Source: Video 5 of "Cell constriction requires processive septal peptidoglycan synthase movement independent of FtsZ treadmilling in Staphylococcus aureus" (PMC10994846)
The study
The authors follow single molecules of division proteins in live S. aureus, a round bacterium, and test how their behaviour relates to the cytoskeletal protein FtsZ and to peptidoglycan (cell wall) synthesis.

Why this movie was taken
To compare two proteins with and without drugs. Top row: FtsW-HT, a septal peptidoglycan synthase. Bottom row: HT-DivIB, its putative activator. Both are Halo-tag fusions in strain JE2 EzrA-sGFP, sparsely labelled with JF549 so that single molecules appear as white spots. Columns: no antibiotic; PC190723 (FtsZ inhibitor); imipenem (beta-lactam, prefers the synthase PBP1); DMPI (inhibits MurJ, the lipid II flippase); vancomycin (blocks peptidoglycan synthesis). Rich-medium cultures, 37 °C; drugs kept present during imaging. Each frame projects three planes, one every 3 s, 0 to 180 s. The last image, at 180 s, shows EzrA-sGFP, which marks the division site. Coloured lines are tracks, blue (0 s) to red (180 s). Cells lie in random orientations. Scale bar 2 µm.

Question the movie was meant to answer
How do single FtsW and DivIB molecules behave over three minutes, and does this differ between treatments?

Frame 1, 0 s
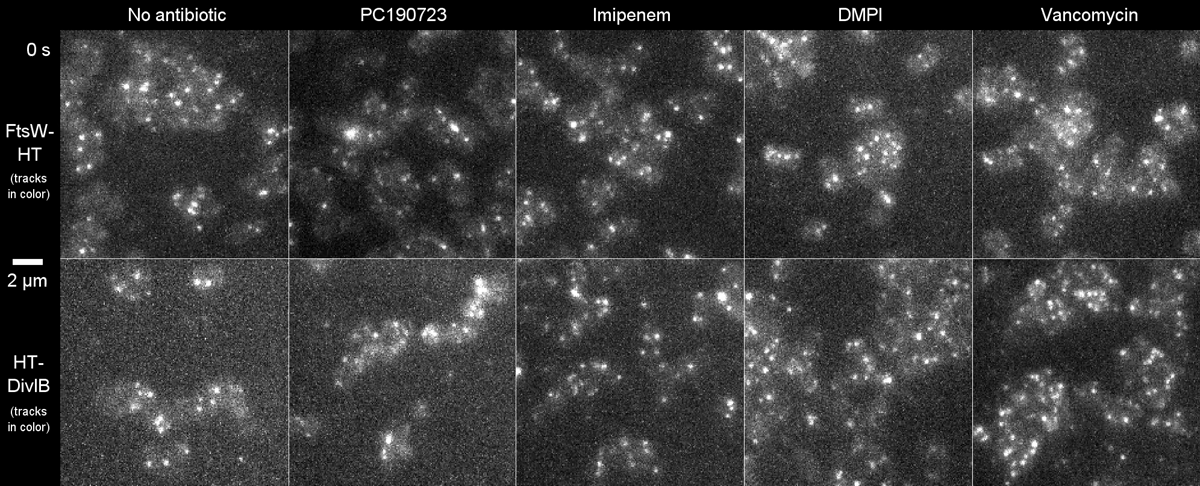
Each of these round *S. aureus* cells divides by building a cross-wall inward from a ring at midcell. FtsZ filaments treadmill under the membrane there and help recruit the division machinery. Within it, FtsW polymerises lipid II, which MurJ flips across the membrane, into glycan strands, while its partner PBP1 crosslinks them; DivIB is thought to help activate FtsW. In *E. coli*, inactive synthases ride FtsZ treadmilling at about 30 nm/s while active ones move at about 9 nm/s (PMC9525312); in *B. subtilis*, synthesis alone drives them (PMC10994842). The drugs separate these possibilities: PC190723 stabilises FtsZ polymers, whereas imipenem blocks crosslinking, DMPI cuts off lipid II supply and vancomycin sequesters the substrate itself.

At the start, both proteins already sit as discrete JF549 spots in the clustered cells under every condition, so the drugs have not abolished punctate localisation. Some spots line up, as with FtsW under PC190723 and DivIB under vancomycin, but these rows run for 2–3 µm, longer than one cell, so they probably span neighbouring cells rather than one edge-on ring. The haze filling many cells is probably fast-diffusing or out-of-focus molecules, and the brightest blobs probably hold several molecules. Sparse labelling means spot number says little about protein abundance. A single instant cannot tell moving molecules from halted ones, and midcell position awaits the EzrA-sGFP image.

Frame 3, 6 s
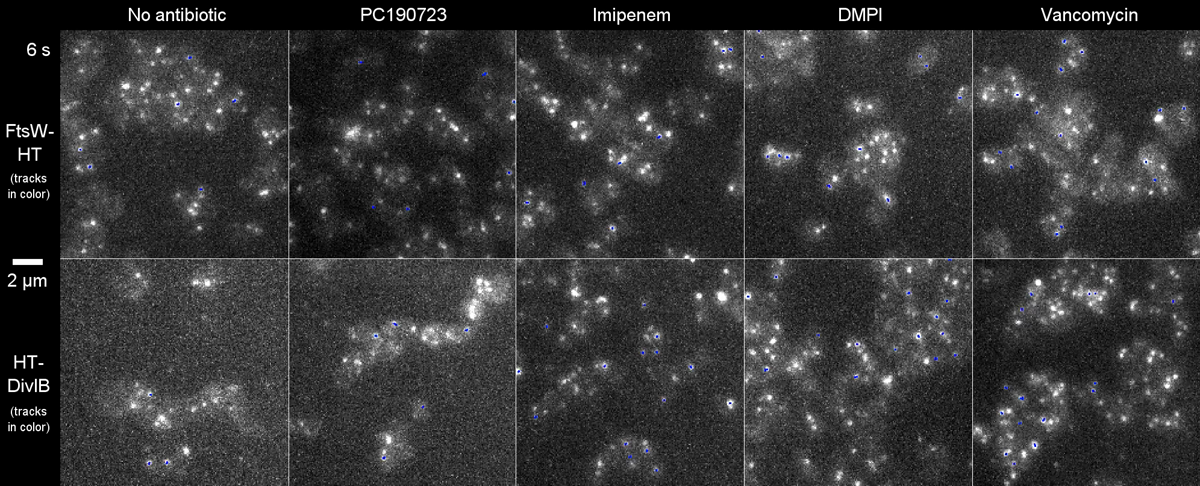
Some FtsW and DivIB molecules are already bound long enough to be followed: in every condition, individual spots stay essentially in place across three consecutive images, so their tracks are still dots. Free membrane proteins would wander far within 3 s, so these molecules are probably held in division complexes. Under DMPI three tracked FtsW molecules lie in a line about 1.4 µm long, and two tracked DivIB molecules sit within the vancomycin row noted earlier. Both lines are longer than a single ring is likely to be, so they probably belong to more than one neighbouring cell.

This is not yet evidence of arrest. Synthesis-driven synthases in other bacteria move at roughly 10 nm/s, only about 60 nm in 6 s, which is too little to resolve here. The untreated molecules look about as still as the drug-treated ones.

Other spots fade or appear between images; an untreated DivIB cell, for instance, loses most of its brightness. Bleaching, blinking, unbinding or movement out of focus could each explain that.

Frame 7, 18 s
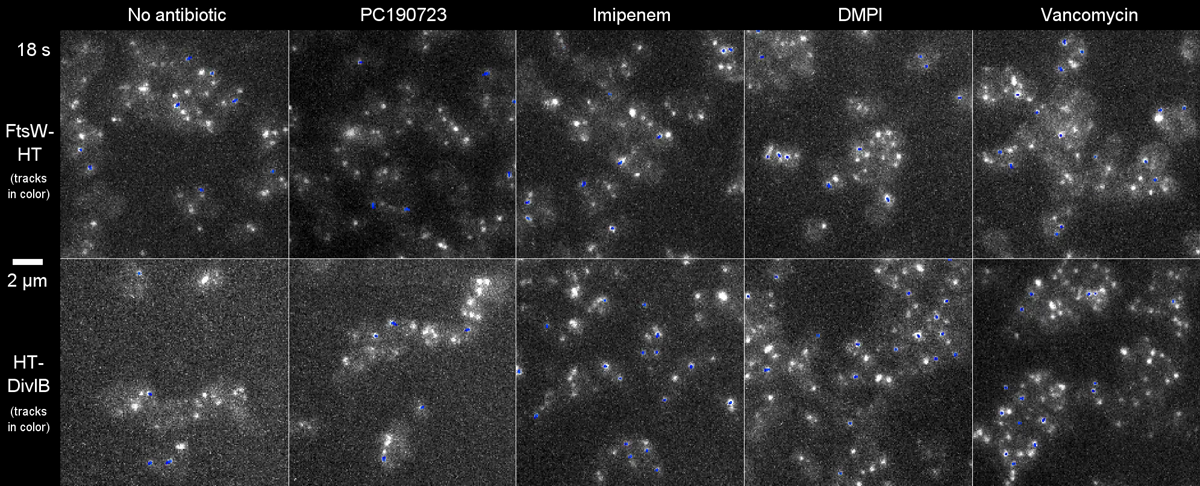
Most tracked FtsW and DivIB molecules remain bound near where they were first seen, many of them now for about 18 s, but the first displacements are appearing. A few FtsW and DivIB tracks under PC190723 have stretched to as much as 300 nm, and the furthest untreated molecules have moved nearly 180 nm, about what synthesis at 10–15 nm/s would give. One lower untreated DivIB molecule and one PC190723 DivIB molecule have drawn short oriented dashes rather than widening blobs, so localisation error alone is an unlikely explanation for them.

Under vancomycin every track is still a dot, and the two DivIB molecules in the aligned row keep their spacing; under imipenem and DMPI nearly all are compact too. Such persistence supports stable attachment rather than chance encounters. The typical molecule has not measurably moved in any treatment, and motion toward or away from the viewer would be foreshortened, so a difference between treatments is only a hint so far.

New tracks have begun, including one in untreated FtsW cells, while other untracked spots come and go, probably through binding turnover, blinking or bleaching.

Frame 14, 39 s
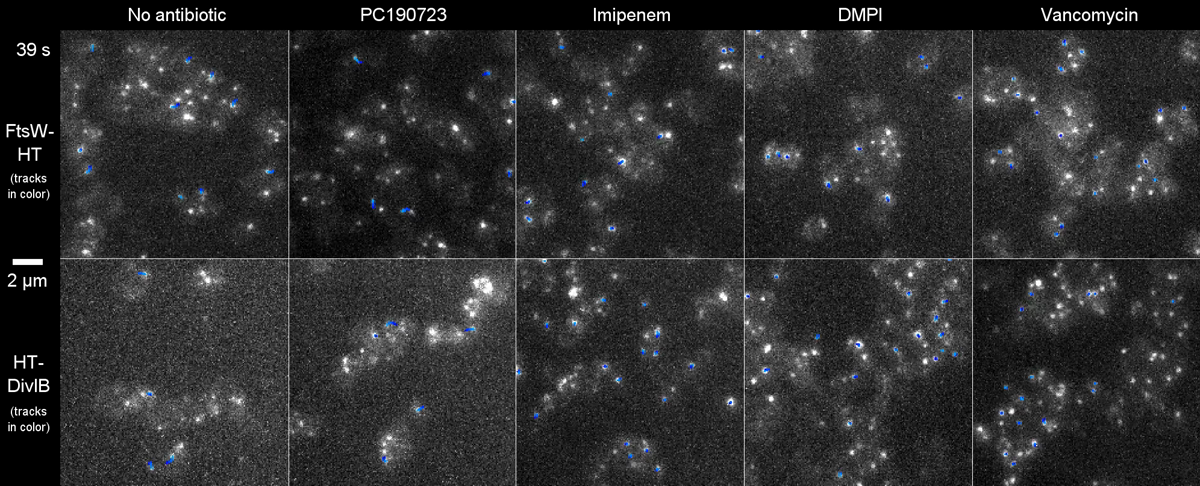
FtsW and DivIB now behave differently between treatments: where wall synthesis is uninhibited molecules advance along a path, while elsewhere most stay where they were bound. Several untreated FtsW tracks and the DivIB pair in the lower untreated cells have lengthened into short streaks, typically 200–300 nm long. Both FtsW and DivIB under PC190723 have done the same, typically about 330 nm, and one DivIB molecule there has drawn a bent path of about 0.5 µm. These distances are compatible with roughly 10 nm/s.

Under imipenem, DMPI and vancomycin, most tracks remain compact, with typical extents under 80 nm. The vancomycin DivIB pair keeps its spacing and so do the outer two of the lined-up FtsW molecules under DMPI, so these molecules are bound but scarcely advancing.

This favours motion that depends on wall synthesis and does not need normal FtsZ dynamics, with DivIB probably travelling in the same complex as FtsW. The streaks are still few and short, and ring orientation can hide movement, so this remains tentative.

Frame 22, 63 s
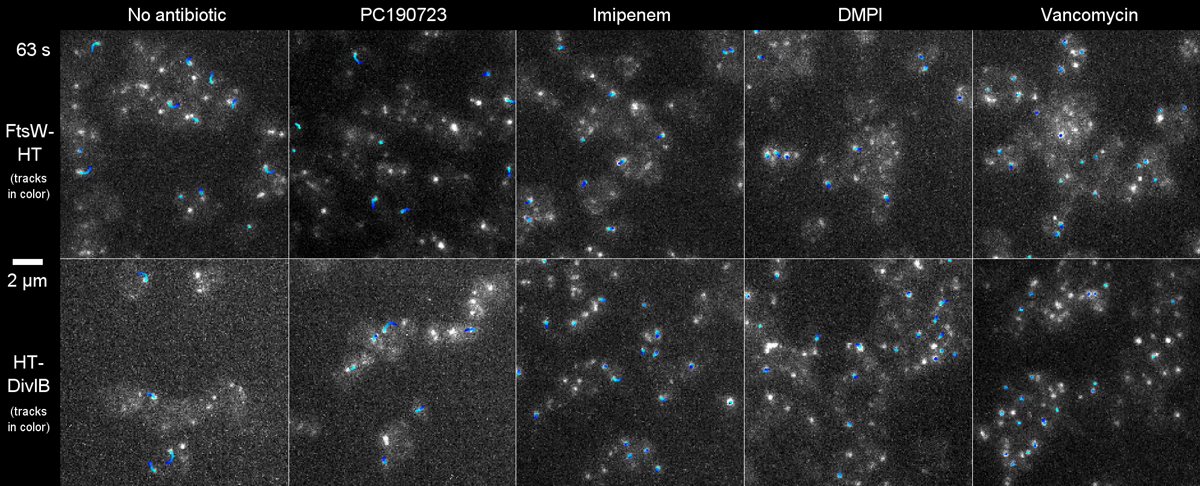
FtsW and DivIB are now clearly moving in one direction in some cells, which strengthens the split seen at 39 s. In untreated cells, several FtsW molecules and the lower DivIB pair have extended their paths, with later positions successively further along. Some paths bend, as expected for complexes following the curved edge of a septum. Both proteins do the same under PC190723: the longest FtsW track spans about 0.55 µm, and one DivIB molecule has drawn a curved path almost 0.8 µm across, still near 10 nm/s. If the drug has stabilised FtsZ as expected, treadmilling is unlikely to be the motor.

Under vancomycin, later positions pile onto earlier ones. Starved of usable lipid II, the synthase probably stays bound but stalls. Imipenem and DMPI are less absolute: most tracks are short, but a few FtsW molecules under imipenem and several DivIB molecules under DMPI have elongated beyond about 200 nm with their positions in time order. The middle of the three lined-up FtsW molecules under DMPI has also begun to shift. Slow residual motion or local cell movement could explain these.

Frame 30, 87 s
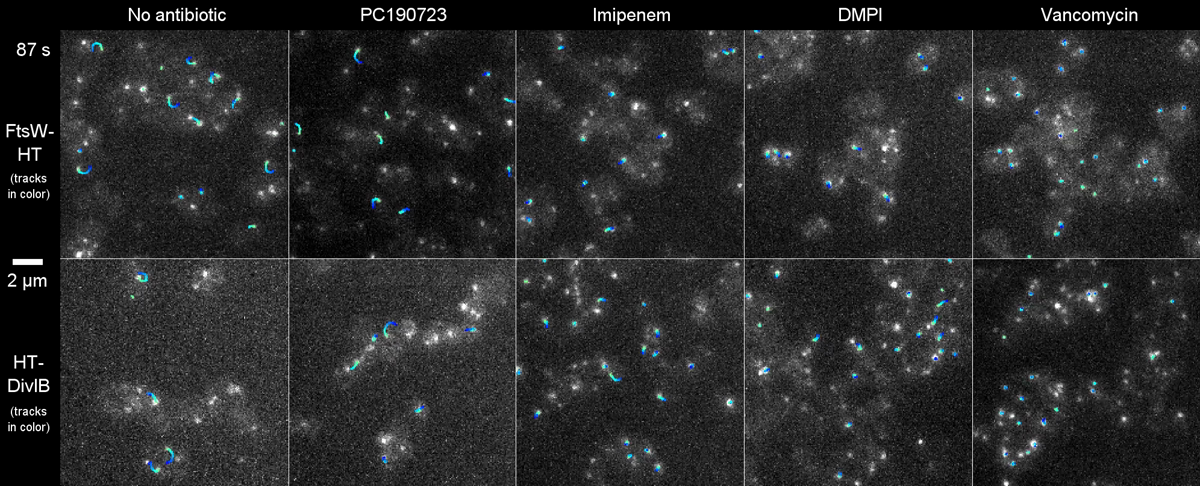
FtsW and DivIB keep advancing where wall synthesis is uninhibited, and their paths now trace septal geometry. Several untreated FtsW tracks have become smooth arcs, and the lower DivIB pair curves along two adjacent arcs, probably on neighbouring rings. The furthest round is an upper untreated DivIB molecule, which has almost closed a loop only about 0.45 µm across, probably a narrow, nearly finished septum, at roughly 15 nm/s. On one untreated FtsW ring a second path has begun close to the start of the first and runs down the other side in the opposite sense; this is probably a second molecule, although a jump and reversal by the first is possible. Under PC190723, FtsW paths lengthen similarly and one DivIB molecule has drawn a pronounced hook. That strengthens the case that both proteins travel together without needing normal FtsZ dynamics.

The inhibition is not uniform. Under DMPI several DivIB molecules have extended into streaks, and under imipenem close to half the tracked molecules, including one DivIB curve, have moved more than about 250 nm, far less than untreated ones. Nearby molecules stay compact, so simple field drift is unlikely; residual synthesis or local cell movement could explain them. Nearly all vancomycin molecules remain stalled but bound.

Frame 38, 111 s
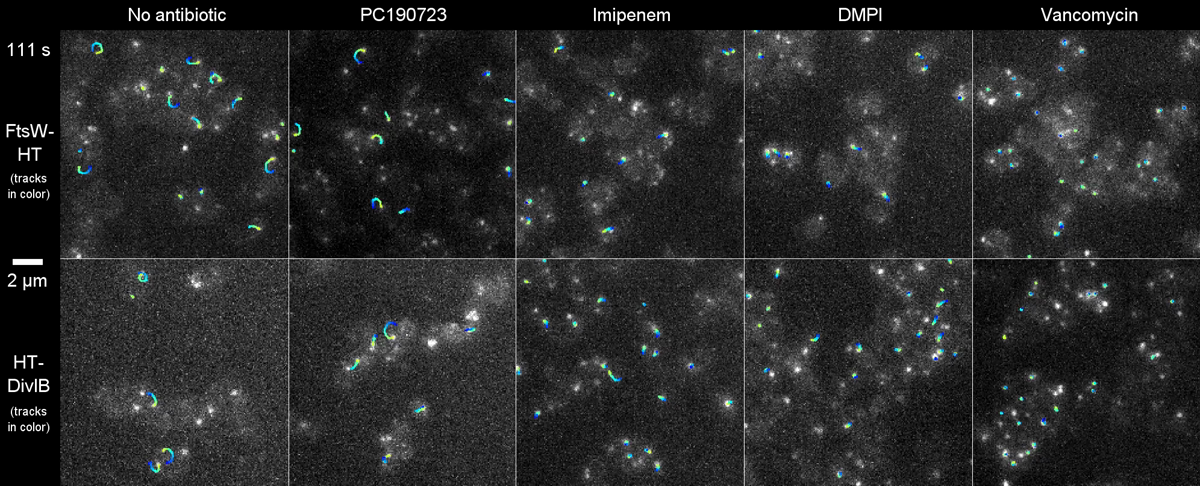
FtsW and DivIB keep circling the division plane where wall synthesis can proceed, with no sign of slowing. The small upper untreated DivIB loop has now closed, the first full circuit: about 1.4 µm of travel in roughly 90 s, or 15 nm/s. One untreated FtsW path has curled most of the way round a loop well under a micron across, probably a partly closed septum seen face-on. The lower DivIB pair has extended both arcs. Under PC190723, FtsW arcs lengthen too, one now bending into a hook, and a DivIB molecule in the lower cells has drawn out a short streak. Path lengths imply about 10–15 nm/s.

Under vancomycin, molecules stay put. Imipenem and DMPI instead slow most molecules without halting them all: about half of the imipenem tracks and over a third of the DMPI tracks have now crept more than 250 nm, in time order, at a few nanometres per second. One DMPI DivIB streak has stopped growing while another, elsewhere in the field, lengthens into an arc, so tracks end at different times, and track ends alone cannot separate stalling from bleaching. Residual synthesis could drive these movers.

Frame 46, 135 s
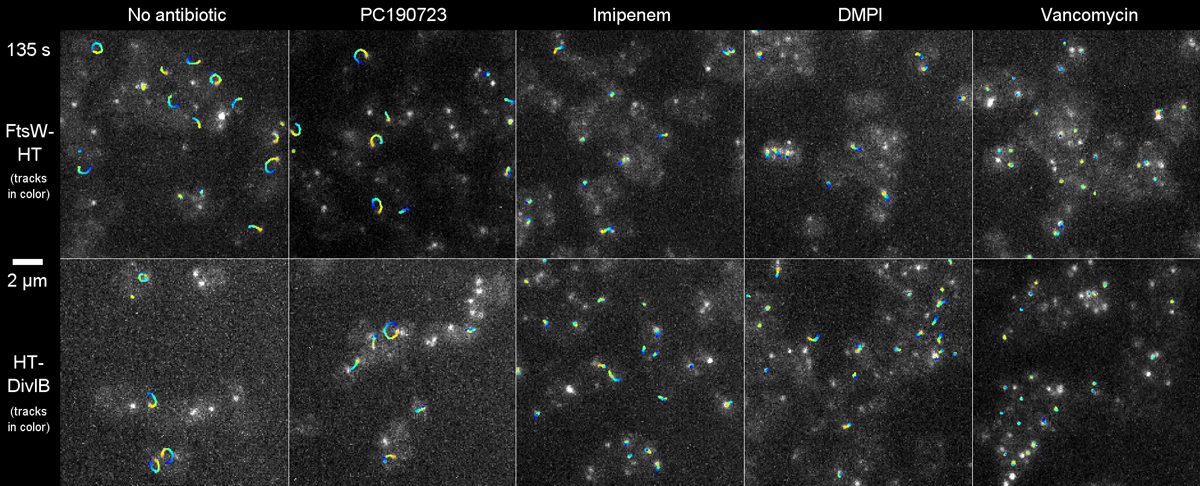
More FtsW and DivIB molecules are now completing near-full circuits of the septum, showing that a single molecule can stay engaged for more than a micron of travel. One untreated FtsW molecule has almost closed a loop in about 100 s, roughly 1.5 µm at 15 nm/s, and the lower DivIB pair has nearly closed two adjacent loops, 0.6–0.9 µm across, on separate rings. Not every closed outline is one circuit: the FtsW ring with two opposed paths is filled in from both sides. The upper DivIB molecule is overlaying its first lap in the same sense, so it has begun a second. Under PC190723, FtsW arcs have curled into hooks or nearly closed ovals, probably tilted rings, and the DivIB hook has become most of a circle.

Under vancomycin, new tracks begin but stay compact, so molecules probably still bind without advancing. Imipenem and DMPI slow rather than uniformly halt movement: FtsW streaks under imipenem and DivIB arcs under DMPI keep lengthening at perhaps 3–6 nm/s, and an imipenem DivIB molecule beside the earlier curve has drawn a short path. FtsW may continue polymerising at a reduced rate while crosslinking is impaired, and leftover lipid II could feed it under DMPI, though local cell movement remains possible for the shortest streaks.

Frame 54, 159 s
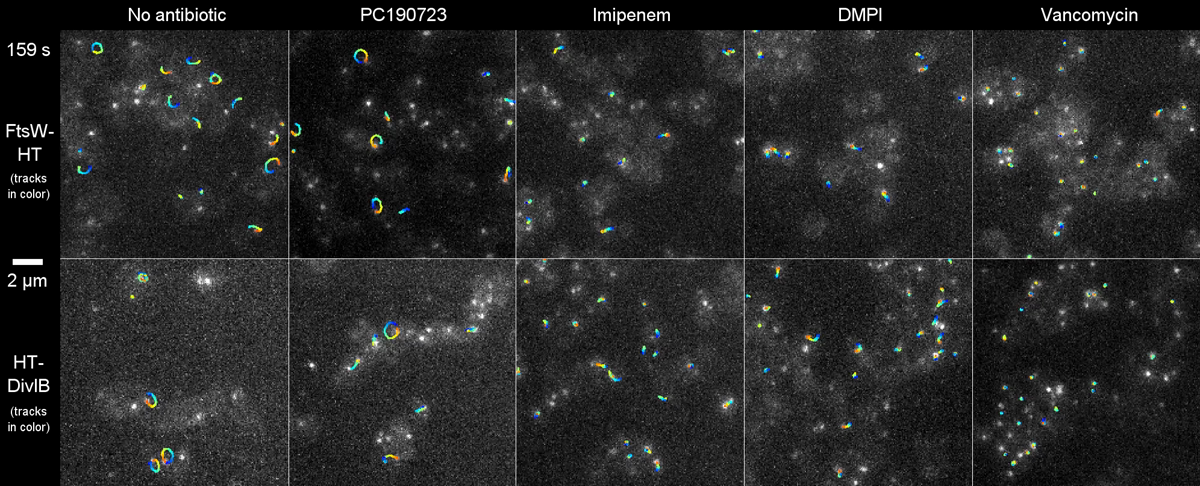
FtsW and DivIB are still circling, and untreated and PC190723-treated molecules mostly keep one sense of travel, as expected if each is carried forward by irreversible glycan-strand elongation. Under PC190723, the DivIB circle has nearly closed, an FtsW oval and a hook have each advanced further round, and another FtsW molecule, having turned at one end of its narrow path, has come back past its start by several hundred nanometres, probably circling a ring seen nearly edge-on. The oval and the hook run in opposite senses, which rules out field drift. Different cells could look reversed simply from viewing side, but the opposed FtsW paths on one untreated ring suggest that direction is set per complex.

Many untreated tracks have stopped growing, probably through bleaching or unbinding, but the small upper DivIB loop is about half-way through a second circuit.

Vancomycin molecules hold their places, apart from one FtsW molecule that has crept about 300 nm since 111 s. Under DMPI, FtsW and DivIB streaks go on lengthening slowly, and the middle of the lined-up FtsW molecules has moved along its neighbours' line. Imipenem tracks gained little; one DivIB molecule's newest positions fall back over its own path, so a reversal, the far side of a tilted ring or a second molecule cannot be told apart.

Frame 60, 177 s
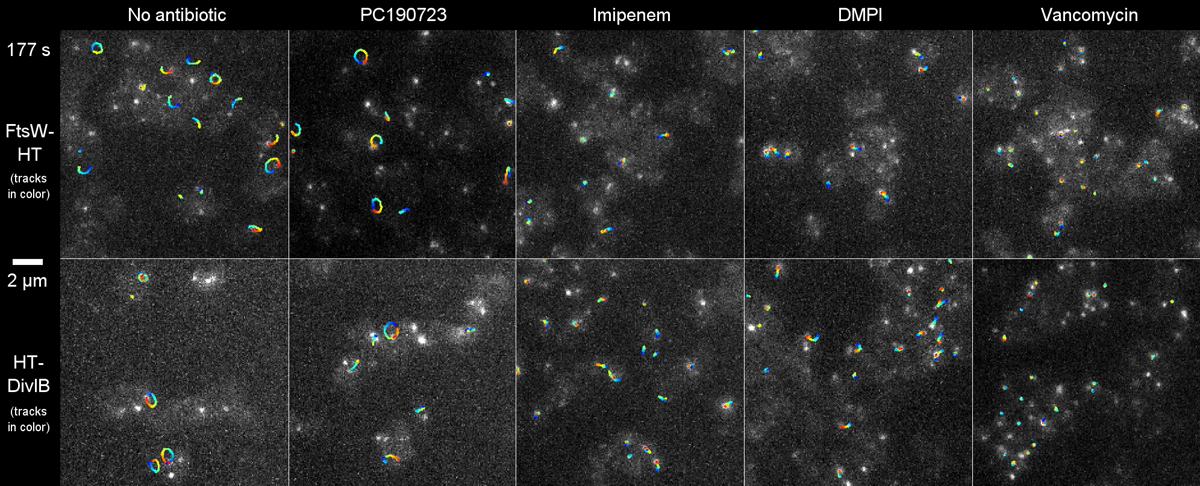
FtsW and DivIB add little new path in these last 18 s, so the contrast between treatments now spans almost the whole recording. The few tracks still active, such as a large untreated FtsW arc, the PC190723 FtsW oval and the PC190723 DivIB circle, gain late positions further along their curves without reversing. The small upper untreated DivIB loop continues its second lap, now partly inside the first.

Under DMPI, roughly half or more of the tracked molecules of both proteins have moved over 250 nm, with positions in time order, and the best movers cover 0.5–0.8 µm in nearly three minutes, about 3–5 nm/s. Several DivIB paths curve as septal arcs do, which cell drift would not produce, so these molecules are probably creeping on residual lipid II. Drift does matter in one place: the cells with the lined-up FtsW molecules have shifted by about 0.2 µm, which accounts for most of the movement of the outer two but not for the longer advance of the middle one. Vancomycin tracks stay compact with late positions over early ones, so most molecules remain in place without advancing. Together this favours wall synthesis, not FtsZ treadmilling, as the motor; EzrA-sGFP must still confirm septal position.

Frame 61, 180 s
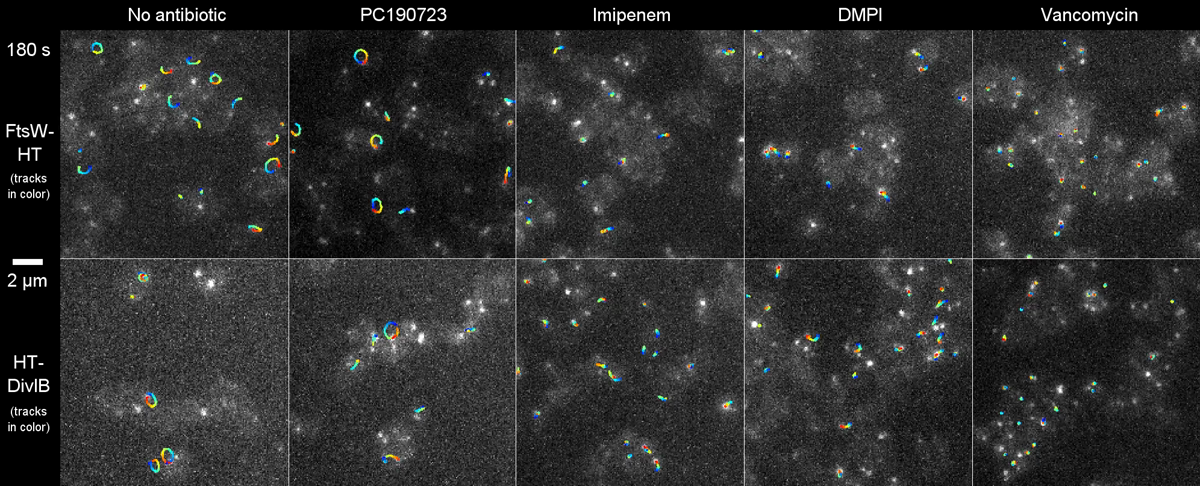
FtsW and DivIB do not measurably change in these 3 s: at 10–15 nm/s they would advance only 30–45 nm, too little to resolve. Flickering untracked spots are no sign of a response.

The finished tracks show what one complex can do. The elliptical untreated DivIB path runs in time order almost once around, roughly 2 µm in up to 180 s, or about 12 nm/s, so this molecule probably stayed engaged throughout. One untreated FtsW molecule went out along one side of a flattened loop and back along the other, probably circling a ring seen nearly edge-on rather than reversing. The small DivIB loop holds close to two laps, with late positions partly inside early ones; septal constriction could do this, but so could localisation error.

PC190723-treated molecules still show comparable loops. Tracks under imipenem and DMPI are about half as long, typically near 0.3 µm across against 0.6–0.7 µm untreated, and vancomycin tracks are almost all dots. This graded loss supports synthesis-driven motion. EzrA-sGFP is not yet shown, so septal position remains inferred.

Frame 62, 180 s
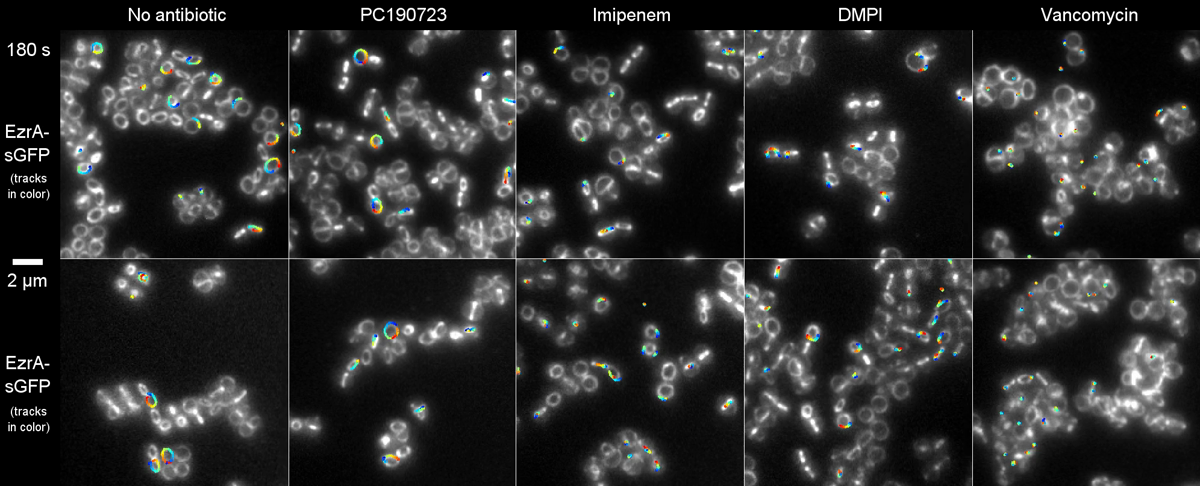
FtsW and DivIB travel around the division site itself: the EzrA-sGFP image, taken after tracking at the same clock time, supports the septal position I had inferred. Under no antibiotic and PC190723, looped tracks overlie face-on or tilted EzrA rings, and straighter ones lie along bright bands, which are rings seen edge-on. Ring orientation therefore explains much of the difference in track shape. EzrA rings persist under PC190723, so disturbing FtsZ has not dismantled these sites during this exposure.

The slow imipenem and DMPI paths are septal too: three DMPI DivIB arcs bend with the EzrA rings beneath them, and two DMPI FtsW molecules on the edge of one ring have crept apart in opposite senses, so this is movement around the ring rather than of the cell. The lined-up FtsW molecules under DMPI sit on two edge-on bands end to end, in neighbouring cells. Many compact tracks also lie on EzrA rings or bands and are probably stalled within the divisome. Not all are: the vancomycin DivIB row does not follow a bright band, and a few spots under imipenem and vancomycin lie outside cells, probably stray dye, so an immobile spot is not by itself a septal molecule.

